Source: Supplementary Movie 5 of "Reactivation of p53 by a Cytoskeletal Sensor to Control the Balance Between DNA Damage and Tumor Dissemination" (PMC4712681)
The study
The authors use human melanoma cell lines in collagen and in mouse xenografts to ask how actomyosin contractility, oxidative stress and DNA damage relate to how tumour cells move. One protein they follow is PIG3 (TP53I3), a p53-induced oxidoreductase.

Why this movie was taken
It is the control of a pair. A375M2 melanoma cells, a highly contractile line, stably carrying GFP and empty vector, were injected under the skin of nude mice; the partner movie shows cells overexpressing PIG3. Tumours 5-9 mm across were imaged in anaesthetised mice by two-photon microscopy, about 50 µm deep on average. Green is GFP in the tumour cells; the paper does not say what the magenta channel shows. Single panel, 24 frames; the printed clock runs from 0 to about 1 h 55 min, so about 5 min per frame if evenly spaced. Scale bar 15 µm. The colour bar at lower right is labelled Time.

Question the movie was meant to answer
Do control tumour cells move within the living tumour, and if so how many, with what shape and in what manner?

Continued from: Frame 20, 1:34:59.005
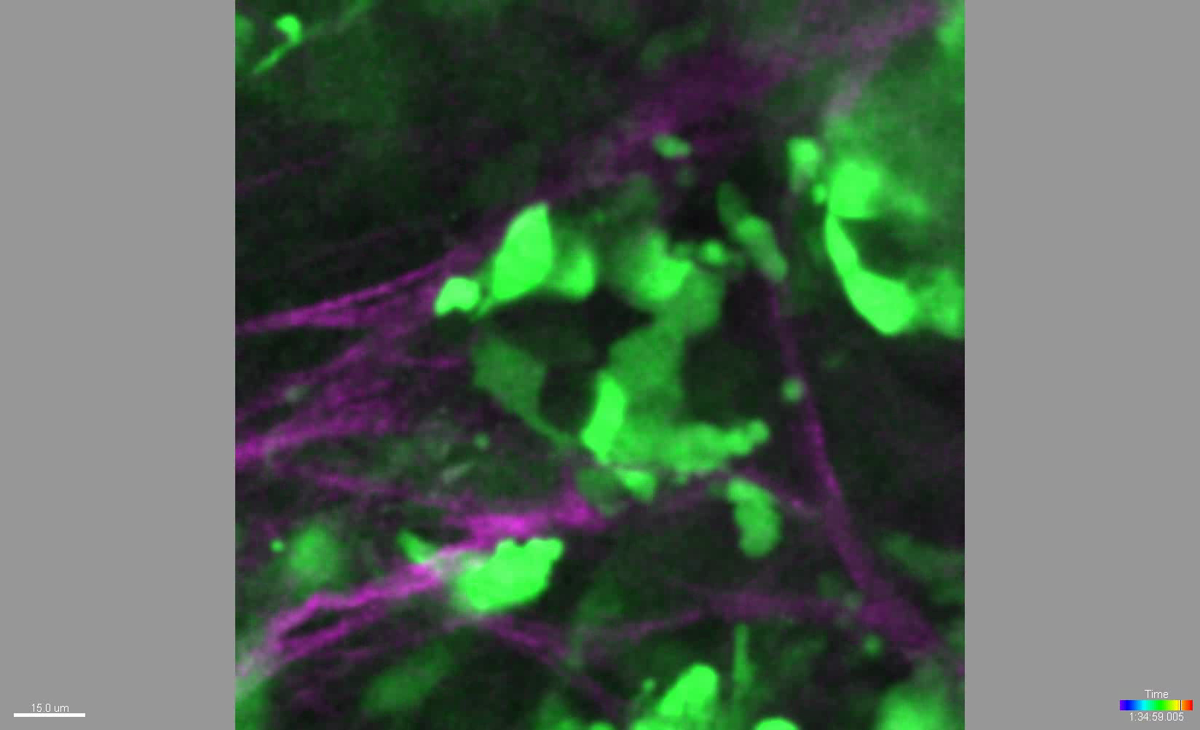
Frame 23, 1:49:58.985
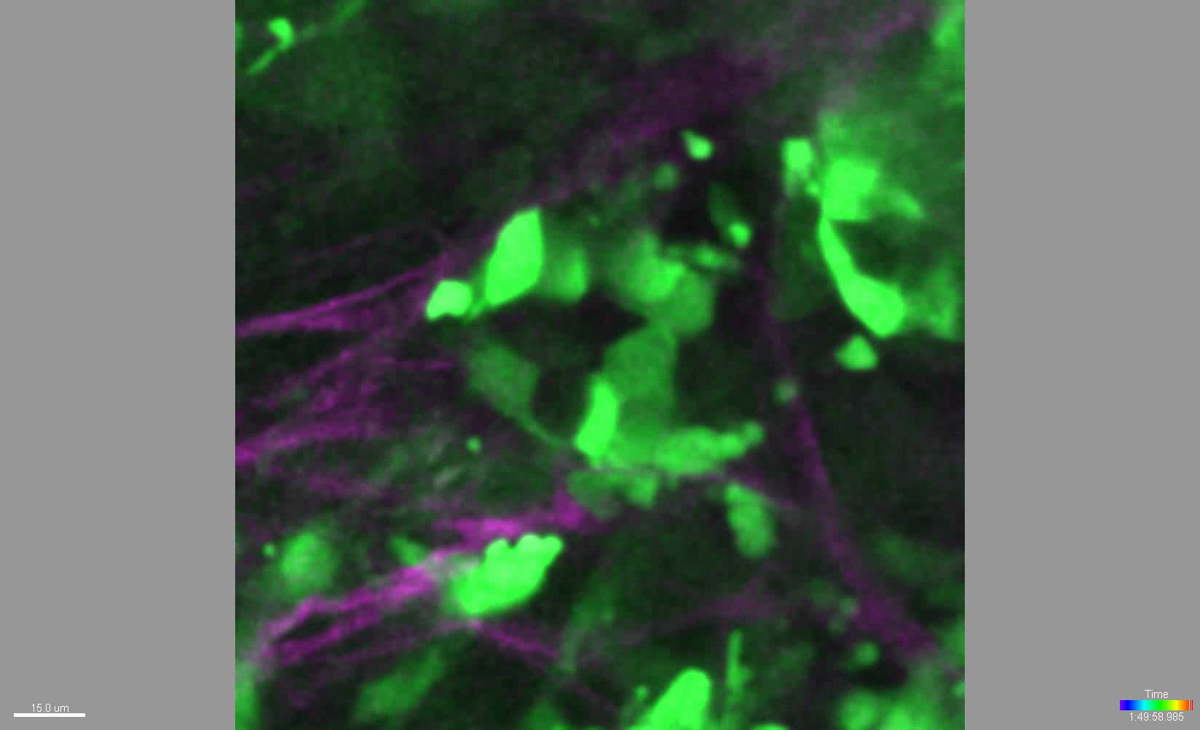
The body that left the gap's rim is now the movie's clearest migrator, while the large tumour cells stay anchored. It leaves the nest, crosses the bordering fibre obliquely and reaches the lower end of the long curved cell in the opposite mass, just over 30 µm away. It covers roughly 15 µm in the first five minutes, then 12, then 5. It goes from a bar to a wedge with a broad front and tapered rear, then to a compact body about 7-8 µm wide. Fast, shape-changing travel suits contraction-driven amoeboid movement, though a host phagocyte carrying GFP could do the same. The dim oval body stays behind at the rim, and the crossing shows that the fibre did not simply guide the mover.

A small bright body, about 5 µm long, then appears in the dark gap and moves about 11 µm along the same rim toward the same exit, suggesting a shared low-resistance path. Its origin is unseen. The small body at the upper bundle creeps about 7 µm in the same general direction.

The hook-shaped body stays stalled. The oblong cell's lobes persist through a transient depth change and its lobed edge gains nearly 2 µm more, so this is probably a real, slow protrusion; individual blebs usually turn over faster.

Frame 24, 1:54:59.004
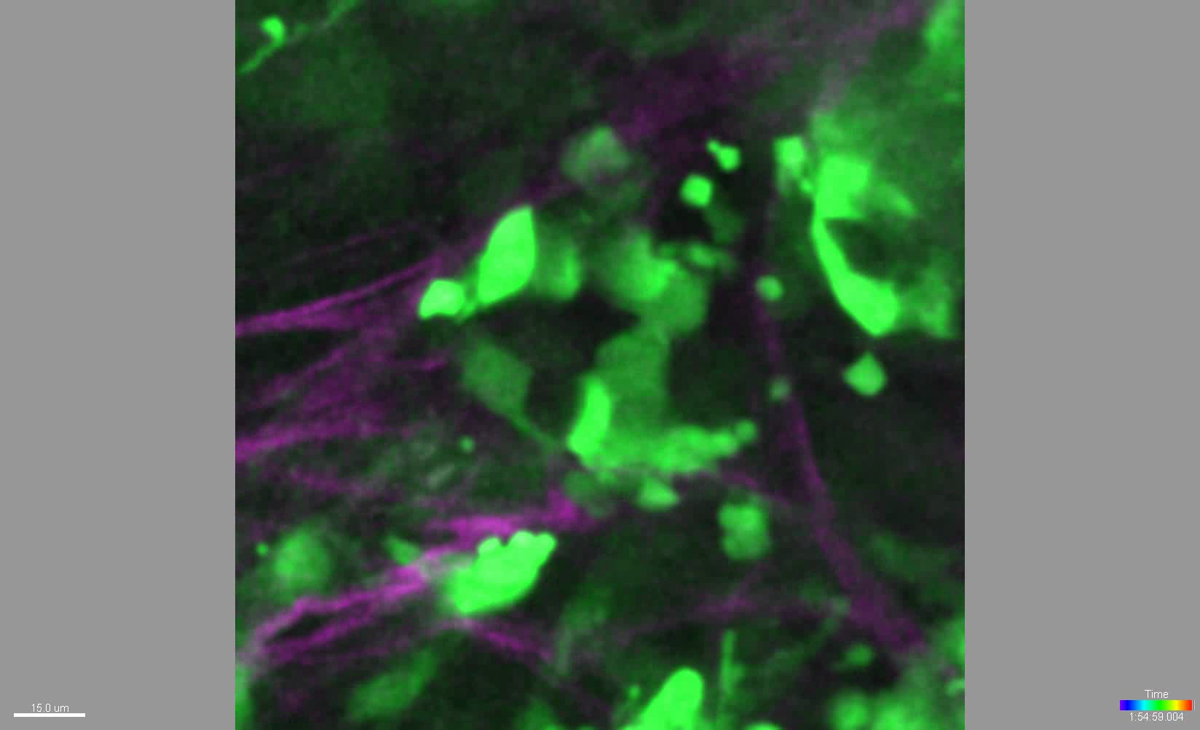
The small GFP-positive bodies keep moving while the large tumour cells stay anchored; about 1.5 µm of shared drift explains the latter's shift. The clearest migrator leaves the long curved cell's end and continues about 6 µm into the open space, forming a broad front with a pointed rear. Its slow pace there was therefore not a stop, and loose adhesion with rear contraction would suit this.

Beside the dark gap, a compact round body now lies on the bordering fibre, about 14-15 µm along the earlier exit route. Its size and implied speed, near 3 µm/min, match the previous small traveller, which supports a shared path. Another bright body, about 6 µm wide, sits in the gap where that traveller was first seen, and the body at the upper bundle has shifted about 7 µm, so a following body is likely but identities cannot be assigned with certainty. A dim cell emerging in the upper fibres probably entered from another depth.

The hook-shaped body draws in its upper end by about 4 µm and rounds up, suggesting contraction without forward progress. The oblong cell's lobed edge stays extended without further gain.

Overall, net travel here belongs to a few small, shape-changing bodies, while the large cells reshape or protrude in place. Whether the travellers are whole tumour cells remains unproven.

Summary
GFP-filled A375M2 cells sit in a mouse tumour crossed by fibres, probably collagen. Most of the large cells are anchored: the oval, upright and horizontal cells keep their mutual positions through about 115 minutes. Tissue drift, later partly reversed, and changes of depth account for most apparent motion, including the early loss of the spindle cells from view (0–35 min). Some anchored cells still reshape: a stalked cell thins and pulls in a corner (35–65 min), and the oblong cell on a fibre slowly protrudes (75–110 min).

Net travel belongs to a few smaller GFP-positive bodies. One appears at 35 min, travels about 20 µm past the oval cell by 65 min, then fades at the rim of a dark gap. A second pushes out beneath the nest (70–85 min), then stalls and rounds up. A third leaves the same rim (90–95 min), crosses a fibre and is still moving at 115 min, after nearly 40 µm. It could be the first body reappearing. A smaller one follows the same route (105–115 min).

They alternate between round, wedge and comma shapes, which suits amoeboid movement driven by cortical contraction. In other work, A375M2 cells are rounded and highly contractile, and need ROCK and myosin II to stay so (PMC4651903). Neither was imaged here.

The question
The movie answers partly. GFP-positive bodies do move within the living tumour: three or four can be followed, or one fewer if the first and third are the same, with one or two more likely near the end, against a larger set of stationary cells. An exact fraction is not possible, because cells enter and leave the plane and some small bodies cannot be tracked between frames.

The movers are compact to short and elongated, change shape as they go, and reach about 1–3 µm/min in bursts. That favours a rounded, amoeboid manner over spindle-shaped crawling. The 35–65 min and 95–115 min frames show it best. Whether every mover is a whole tumour cell is unproven, and this control alone says nothing about PIG3's effect.

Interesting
First, the movers are often only 4–8 µm wide, smaller than the anchored cells; the oval cell is about 20 by 11 µm. They could be tumour cells cut in section, anucleate fragments, or host phagocytes carrying GFP; in another mouse melanoma, skin macrophages ingest live tumour cells (PMC13193709). I am unsure which. A nuclear H2B label, a host myeloid reporter and full z-stacks would distinguish them.

Second, movers repeatedly use the rim of the dark gap and leave across the same fibre: the third at 95–100 min, then a smaller body at 110–115 min, with another waiting where that one began. This suggests a shared low-resistance path, such as loose matrix or a vessel edge. Confidence is moderate for the route and low for its nature. Injected dextran, a vessel label and longer tracking would test it.

Third, the oblong cell across a fibre pushes a lobed edge forward by about 7 µm between 75 and 110 min, roughly 0.2 µm/min, while its body stays on the fibre. The advance begins while the section is steady and survives a depth change, so it is probably real. Whether blebbing or actin-driven protrusion builds it is a guess. Imaging every few seconds with membrane and myosin reporters, with and without ROCK inhibition, would show.

